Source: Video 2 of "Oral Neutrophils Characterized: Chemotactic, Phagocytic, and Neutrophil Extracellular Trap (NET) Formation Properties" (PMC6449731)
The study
The authors isolate neutrophils from the venous blood (cPMNs) and from oral rinses (oPMNs) of healthy human donors and compare their chemotaxis, uptake and killing of microbes, and NET formation.

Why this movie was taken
It is one of four chemotaxis films (blood or oral cells, each with PBS or fMLP). This one shows blood neutrophils with the chemoattractant fMLP (15 nM). Cells were attached to a BSA-coated coverslip in an Insall chamber; the fMLP source lies to the North (top) of the frame. Single panel, video microscopy at 20x; no fluorescent marker is described for this assay, and cells appear bright on a dark background. Fifteen randomly chosen cells were tracked with the MTrackJ plugin: the numbered coloured circles and lines are overlays, one colour per cell, not stains. The circle marked R is not explained in the paper. One image every 30 s for 20 min, 40 frames. Scale bar 100 µm.

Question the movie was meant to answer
Do blood neutrophils move when exposed to fMLP, and if so how far, how fast and in which directions?

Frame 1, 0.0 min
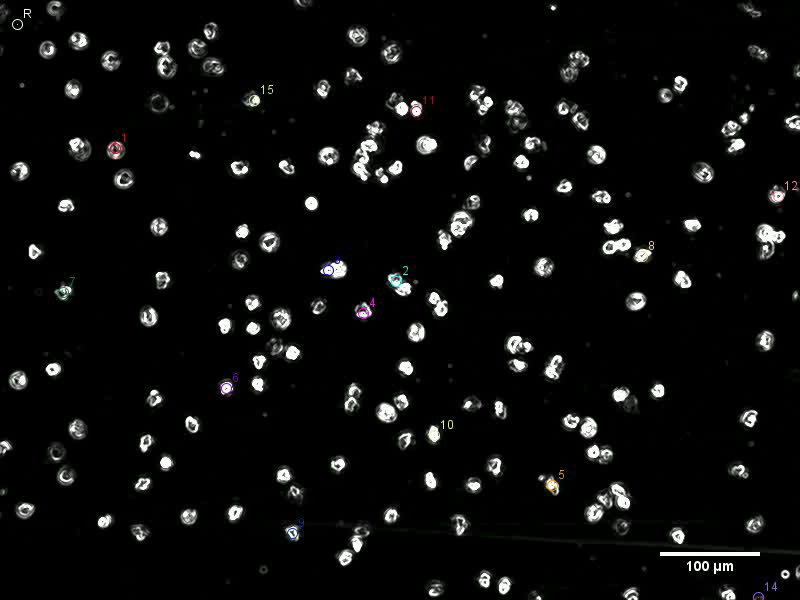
These are human blood neutrophils, short-lived phagocytes that normally leave vessels and crawl toward infection, here settled on BSA-coated glass with fMLP diffusing from the north. fMLP mimics the formylated peptides that bacteria shed. In work on neutrophils generally, it binds the receptor FPR1, and Gi signalling through PI3K and Rac then drives Arp2/3-dependent actin growth at the front, while RhoA and myosin II contract the rear. The cell reads a gradient by comparing receptor occupancy across its own length, so it can polarise and steer before it has travelled anywhere. The film asks whether these cells move at all (chemokinesis) and whether they favour the source (chemotaxis), which are separate questions.

At the start, well over a hundred cells lie scattered across the field with no obvious crowding toward the source. Many are round and roughly 10–20 µm across, the broader ring-like ones probably flattened on the glass. Others are angular or lopsided, so some have probably begun to polarise, since adhesion alone can prime neutrophils. Several touch in pairs or short chains, perhaps through activated integrins or simply from how they settled. The unlabelled contrast cannot show where actin or signalling is concentrated, and one frame cannot reveal movement or a common direction.

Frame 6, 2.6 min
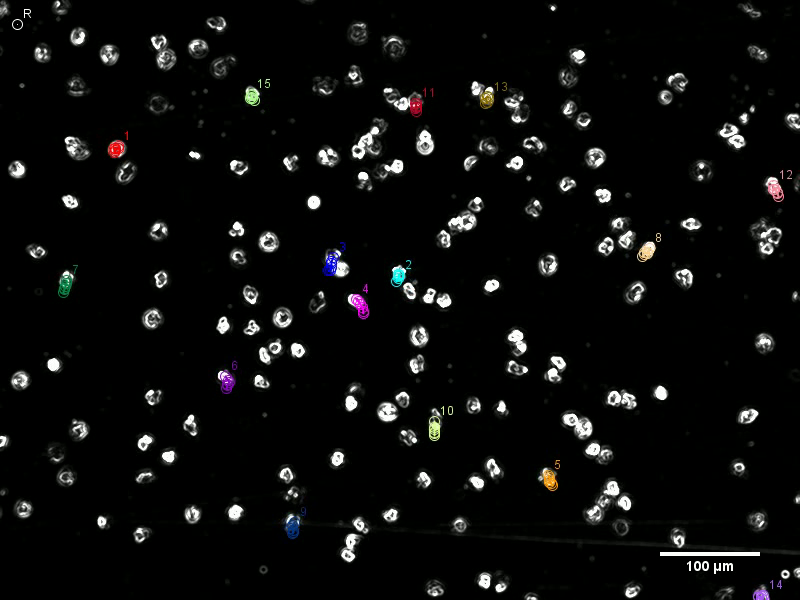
The neutrophils have begun to crawl, and most tracked cells head toward the fMLP source, so this is more than jostling. Cells 3, 4, 7, 10 and 12 have each moved roughly 12–15 µm, about a body length, or around 5 µm/min. Cells 3 and 4 shift only about 2 µm in the first half-minute, while cell 4 already carries a small bright knob on its source side; a front thus probably forms before the body follows. Cell 8 takes an oblique path, about as much sideways as toward the source, while flattened cell 1 hardly moves.

About three quarters of the untracked cells that can be followed move less than 5 µm, including broad, spread ones, which argues against flow or stage drift carrying the field. Spread cells are perhaps too strongly adherent, or not yet polarised. Other untracked cells do crawl, some sideways and very few away from the source, so the tracked sample is livelier than the population but shares its bias.

Cells 2 and 3 are pulling away from their touching neighbours, so those contacts were weak, favouring chance settling over firm adhesion.

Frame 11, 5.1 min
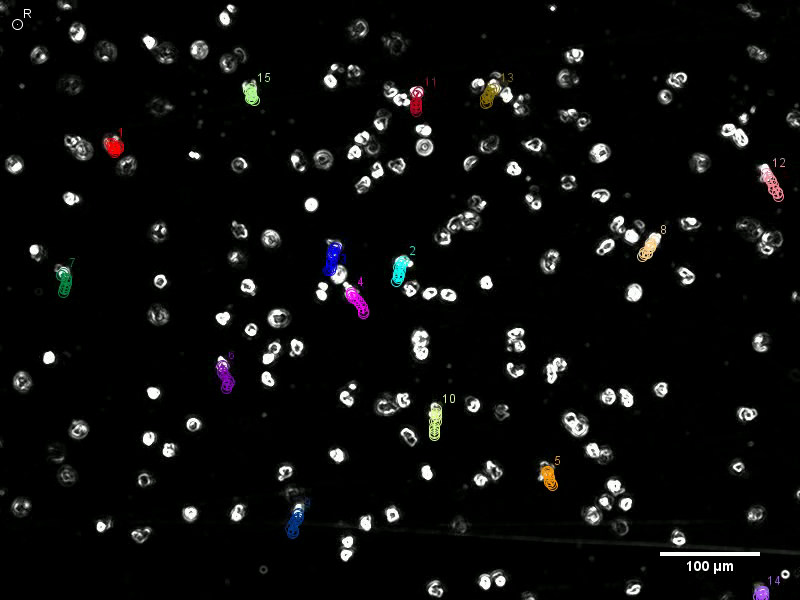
The moving neutrophils now show persistence: most tracked cells hold their earlier heading toward the fMLP source. Cells 10 and 12 add roughly another 10–11 µm each, a little over 4 µm/min, so their fronts have probably stayed stable, with actin growth ahead and contraction behind. Cell 4 slows while curving diagonally, and cells 5 and 15 gain only a few micrometres, so polarity strength or adhesion probably differs from cell to cell. Cell 8 keeps to an oblique path, now more toward the source than sideways.

Untracked cells add independent support. A small cell crawls off the source side of a broad, flattened neighbour that stays put, and below the centre another closes about 10 µm to touch the cell ahead. Among untracked cells that travel clearly, far more go toward the source than away from it. The near-stationary round and spread cells still argue against drift. Touching therefore seems partly a by-product of traffic, with no local clustering around one cell that would suggest relayed attractants.

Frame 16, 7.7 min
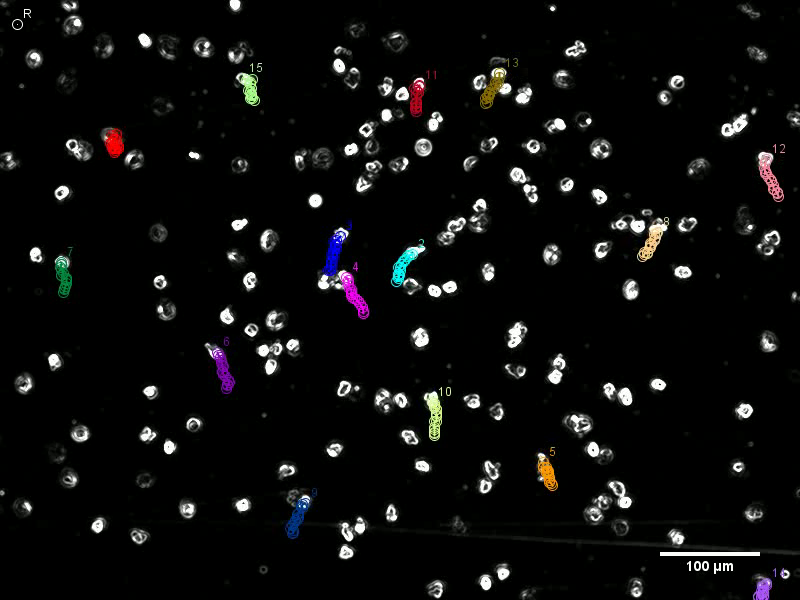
The neutrophils keep crawling toward the fMLP source, but individual cells now change speed and steer along the way. Cells 3, 4 and 13 each advance roughly 13–18 µm, about 5–7 µm/min. Cell 4 has recovered from its slow spell even though it runs into the broad cell that cell 3 touched at the start, and cell 5 gains about 12 µm, so the earlier lags were pauses rather than fixed differences in motility. Even cell 1, nearly stationary before, has shifted about 10 µm toward the source, so late starters can still respond.

Cell 2 bends diagonally and ends with a bright extension on its leading side, while a thin process projects ahead of cell 6 along its path. These are probably actin-driven protrusions that set the next heading; cell 2's turn suggests the front is re-biased as it goes, through noise or competing protrusions, rather than locked to the gradient.

Among untracked cells, one right of centre also moves about 11 µm toward the source, but another drifts a few micrometres away and many spread cells stay put, so the response remains uneven.

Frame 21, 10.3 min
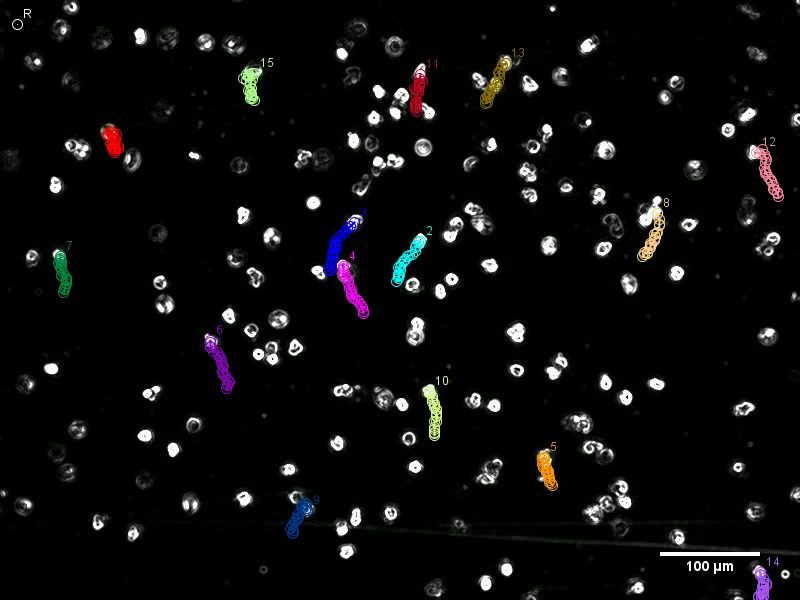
The neutrophils remain polarised toward the fMLP source but correct their steering as they crawl. Cell 2 first shifts about 5 µm toward last interval's oblique extension, draws it in and becomes compact, then turns more toward the source, covering about 15 µm overall. That protrusion therefore steered the cell briefly before a front facing the source probably took over, so the gradient still biases front selection. Cell 6 advances about 16 µm along the line of its thin process, consistent with a stabilised leading edge.

Cell 3 swings onto a diagonal and covers roughly 20 µm, nearer 8 µm/min, while cells 4 and 8 straighten toward the source, cell 4 while overlapping the broad cell it has met. So speed and directional accuracy are partly separable.

Cell 5 nearly stalls after its burst, cell 15 moves mostly sideways, and cell 9 slips about 6 µm back from the source. Probably their fronts have weakened or are competing, though local adhesion could also hold them. Untracked spread cells still stay put, so a shared gradient has not synchronised the population.

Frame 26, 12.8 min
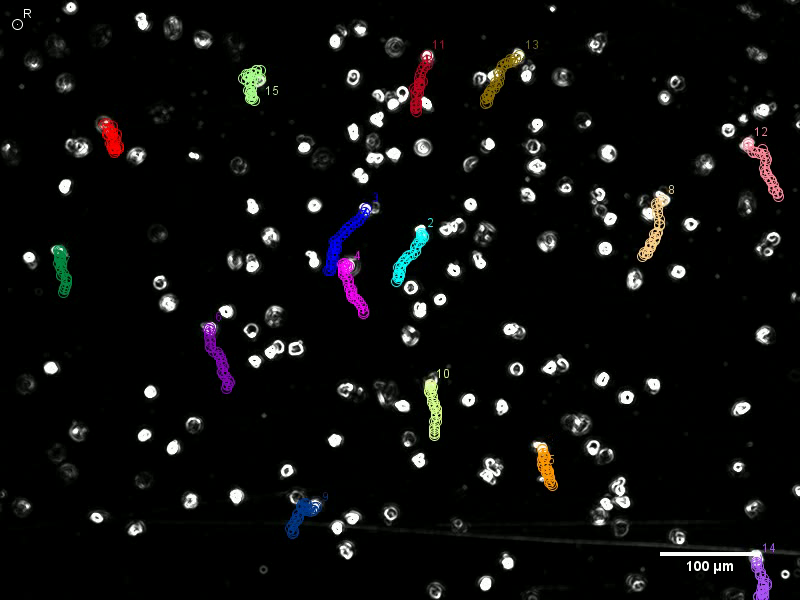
The neutrophils remain motile under fMLP, but more of them now lose accuracy or stop, so moving and steering separate further. Cells 11, 14 and 6 still head mainly toward the source, covering about 18, 13 and 9 µm, and cell 3 keeps its fast diagonal at about 7 µm/min. Cell 13 travels about 14 µm but turns largely sideways, while cell 12 covers about 12 µm on a diagonal leaning the opposite way, which argues against drift. Their motors are intact, so the front has probably been re-biased by noise. Cell 15 loops and ends slightly away from the source: its polarity axis has reorganised while it stayed motile.

Cell 4 stalls almost completely while overlapping its broad, flattened neighbour; contact may be blocking its front, but it had crawled across that cell for several minutes first, so a spontaneous pause is equally possible. Cells 2 and 10 slow to about 2–3 µm/min, whereas late starter cell 1 gains about 10 µm.

Below cell 2, an untracked small cell pulls off its flattened neighbour toward the source, so contact does not always trap a cell.

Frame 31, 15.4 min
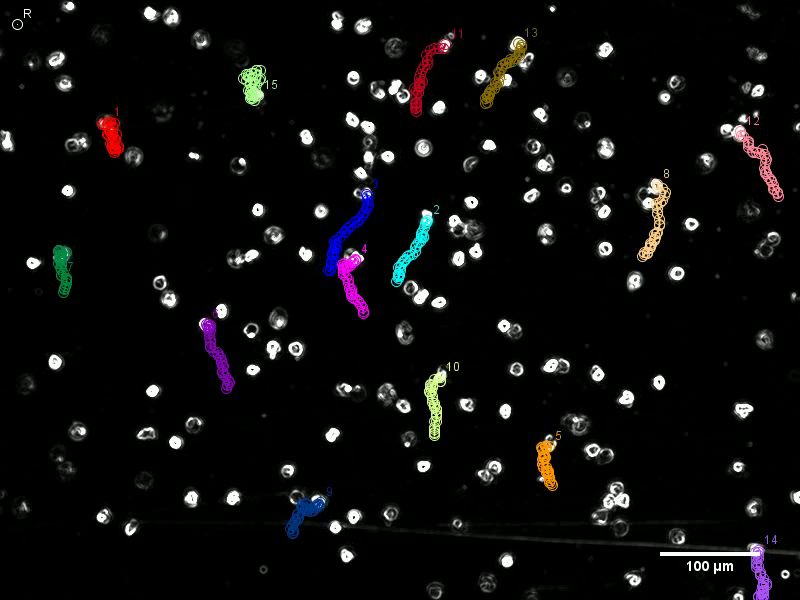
The neutrophils still carry the polarity and traction machinery to crawl, but they keep exchanging roles: cells that had strayed re-aim toward the fMLP source while accurate ones turn or stop. Cell 13 drops its sideways heading and cell 3 its diagonal, covering about 11 and 14 µm toward the source, while cell 12 holds its diagonal. Cell 2 recovers from about 3 to nearly 6 µm/min. So neither deviation nor slowing here was lasting, consistent with fronts that are repeatedly re-biased by the gradient.

Cell 15 does the opposite, crawling about 15 µm straight away from the source, so an intact motor can run against the gradient. Cell 11 stays fast but bends largely sideways, whereas cells 6, 7 and 1 nearly stall, so cell 1's late start has not become sustained migration. Cell 4 leaves its stall by moving about 11 µm diagonally. Its broad neighbour appears to shift a similar distance toward the source and emerges on cell 4's other side, so the two cells probably slide past each other rather than one rounding a fixed obstacle.

Two untracked cells beside cell 3's path shift 6–8 µm sideways and slightly away from the source, so bias remains incomplete.

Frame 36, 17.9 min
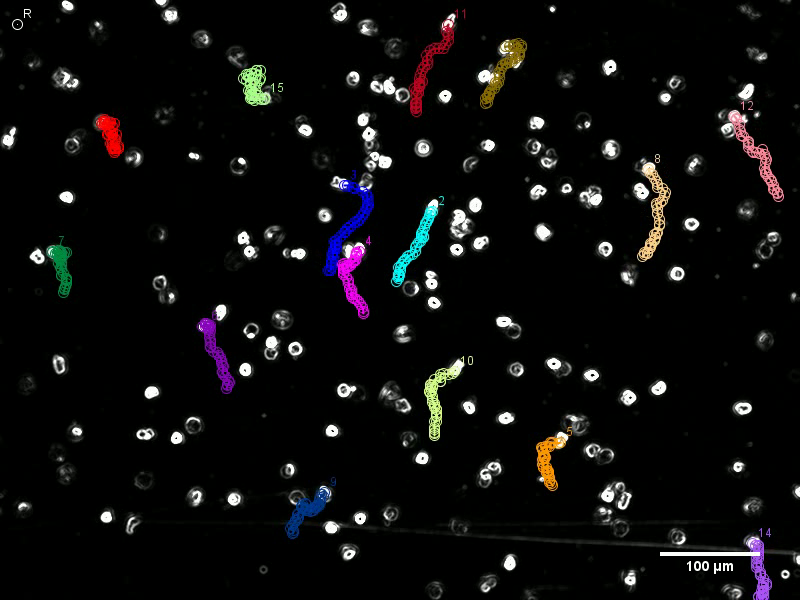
The neutrophils are splitting into cells that renew their polarity and cells that do not. Cell 11 abandons its sideways bend and cell 9, long erratic, re-aims: they travel about 20 and 12 µm, mainly toward the fMLP source. Cells 8 and 12 also advance about 18 µm. Cell 10 stretches along its diagonal, its front reaching well ahead of its body, while cell 5 turns largely sideways and cell 13 slips about 12 µm sideways and slightly back, so active crawling still does not guarantee accuracy.

Cells 1, 6 and 7 make little or no sourceward progress for a second interval, so some stalls outlast the short pauses seen earlier. Receptor desensitisation, front collapse or firm adhesion could each explain this; motile neighbours make general exhaustion unlikely.

Cell 3 pours into a ring-like lobe that already projected from its side, while the cell ahead backs down and touches it; it ends roughly 20–25 µm away, mostly sideways. The turn was therefore prepared before contact, though contact may have reinforced it. Cell 4 advances only about 5 µm, toward the source, beside its once flattened neighbour, now compact. Below cell 2, an untracked cell crawls about 17 µm diagonally sourceward while its companion shifts slightly sideways.

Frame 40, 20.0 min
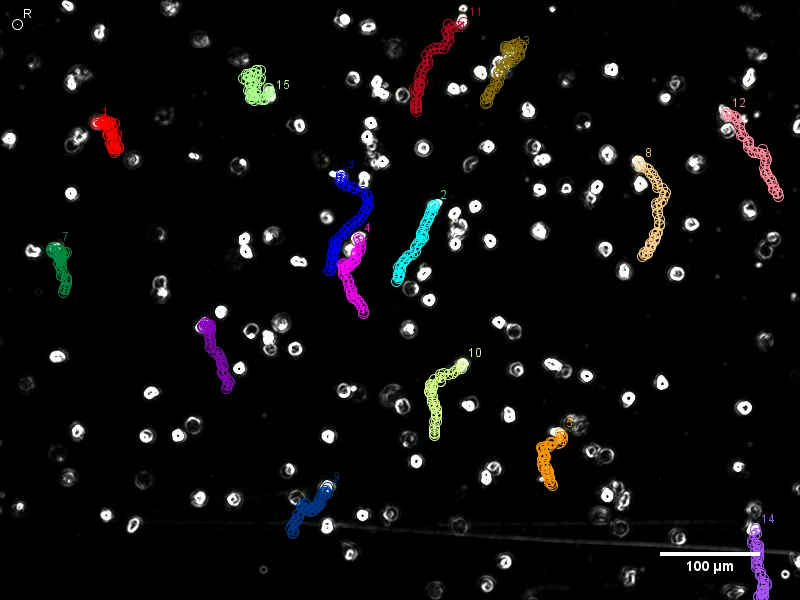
The neutrophils are still motile at the end, but their progress is less directed. Cells 4 and 14 still head for the fMLP source, gaining about 15 and 10 µm, while cells 8, 11 and 12 crawl roughly 8–14 µm mostly sideways. Cell 10 rounds up from its stretch and moves on diagonally, cells 2 and 5 drop to about 2–3 µm/min, and cells 1, 6 and 7 stay almost stalled. Receptor desensitisation, a flattening gradient or firmer adhesion could contribute, though earlier recoveries caution against calling this permanent.

Cell 3 has left its neighbour and moves about 11 µm, mainly sourceward, keeping a small bright process on its side. Cell 13 drifts a few micrometres back from the source.

An elongated untracked cell left of cell 4 steadily moves about 8 µm away from the source. Even so, nearly every tracked cell ends sourceward of its start, roughly 30–100 µm away, while cell 15 has looped with little net gain. Among these tracked cells, repeated noisy corrections therefore sum to chemotaxis; in the companion PBS film the tracked blood cells mostly stay within about 10–25 µm with no common heading, so the directed travel depends on fMLP.

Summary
Blood neutrophils convert fMLP into directed crawling. In neutrophils generally, formyl-peptide receptors signal through Gi; Rac and Cdc42 build an actin-rich front while RhoA and myosin II contract the rear [PMC8595366]; none of these molecules is visible here. At 0 min the cells are scattered and often angular. By 2.6 min most tracked cells crawl toward the source, and to 5.1 min their headings are remarkably alike, at up to about 5–6 µm/min. From 7.7 to 12.8 min they diverge: cell 2 turns and re-aims, cell 3 takes a fast diagonal, cell 4 stalls while overlapping a broad neighbour and cell 15 loops. At 15.4 and 17.9 min several strays correct course, cell 15 first crawls straight away from the source, and cells 1, 6 and 7 stall. Tracked speed stays near 4 µm/min throughout, but the share of travel directed at the source falls from about 90% to below 60%. Sourceward progress thus ends roughly a third below that of the first 5 min, and cell 13 has lost some ground since 15.4 min. Repeated, imperfect correction of polarity probably produces the net bias.

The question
Yes, blood neutrophils move in fMLP, mainly toward the source. Comparing 0 and 20 min, 14 of 15 tracked cells end clearly sourceward; net displacements span roughly 15–100 µm and average near 67 µm, or about 3.4 µm/min net. Path speeds are higher, with bursts near 8 µm/min. Cell 15 ends mostly sideways. The 5.1 min frame shows the bias best, and 10.3–20 min show its noise. Stationary cells and debris rule out drift. In the companion PBS film tracked blood cells mostly stay within about 10–25 µm without a common heading, so the long directed paths depend on fMLP; medium-only controls in the same kind of chamber likewise moved very little [PMC4340045]. The movie answers clearly for tracked cells but only partly for the population: of roughly 100 untracked cells that can be followed, about 65–75% move less than 5 µm per 2.6 min, so the tracked cells overstate typical motility.

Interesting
First, accuracy, rather than speed, declines. Tracked headings diverge after 7.7 min. Among untracked cells that move, sourceward travel outnumbers retreat several-fold until 12.8 min, then the two nearly balance. Receptor desensitisation or a flattening gradient could explain this. I am fairly confident of the change, not the cause. Imaging a dye gradient, or renewing fMLP, would separate them.

Second, many cells look angular or textured at 0 min but compact and ring-like by 20 min, even while others crawl. The PBS film shows the same change, so fMLP is probably not its cause; reduced spreading, changing adhesion or focus remain possible, with low to moderate confidence. Interference reflection microscopy with an actin reporter would test it.

Third, contact has no simple effect on crawling. Cell 4 crosses a broad neighbour for several minutes before stalling, then the two appear to slide past each other as both move sourceward; cell 3 projects a side lobe before touching the cell ahead, then flows into it. Other cells leave contacts freely. Confidence that contact redirects cells is low; labelled cells at different densities, with and without β2-integrin blockade, would show whether contact or adhesion matters.

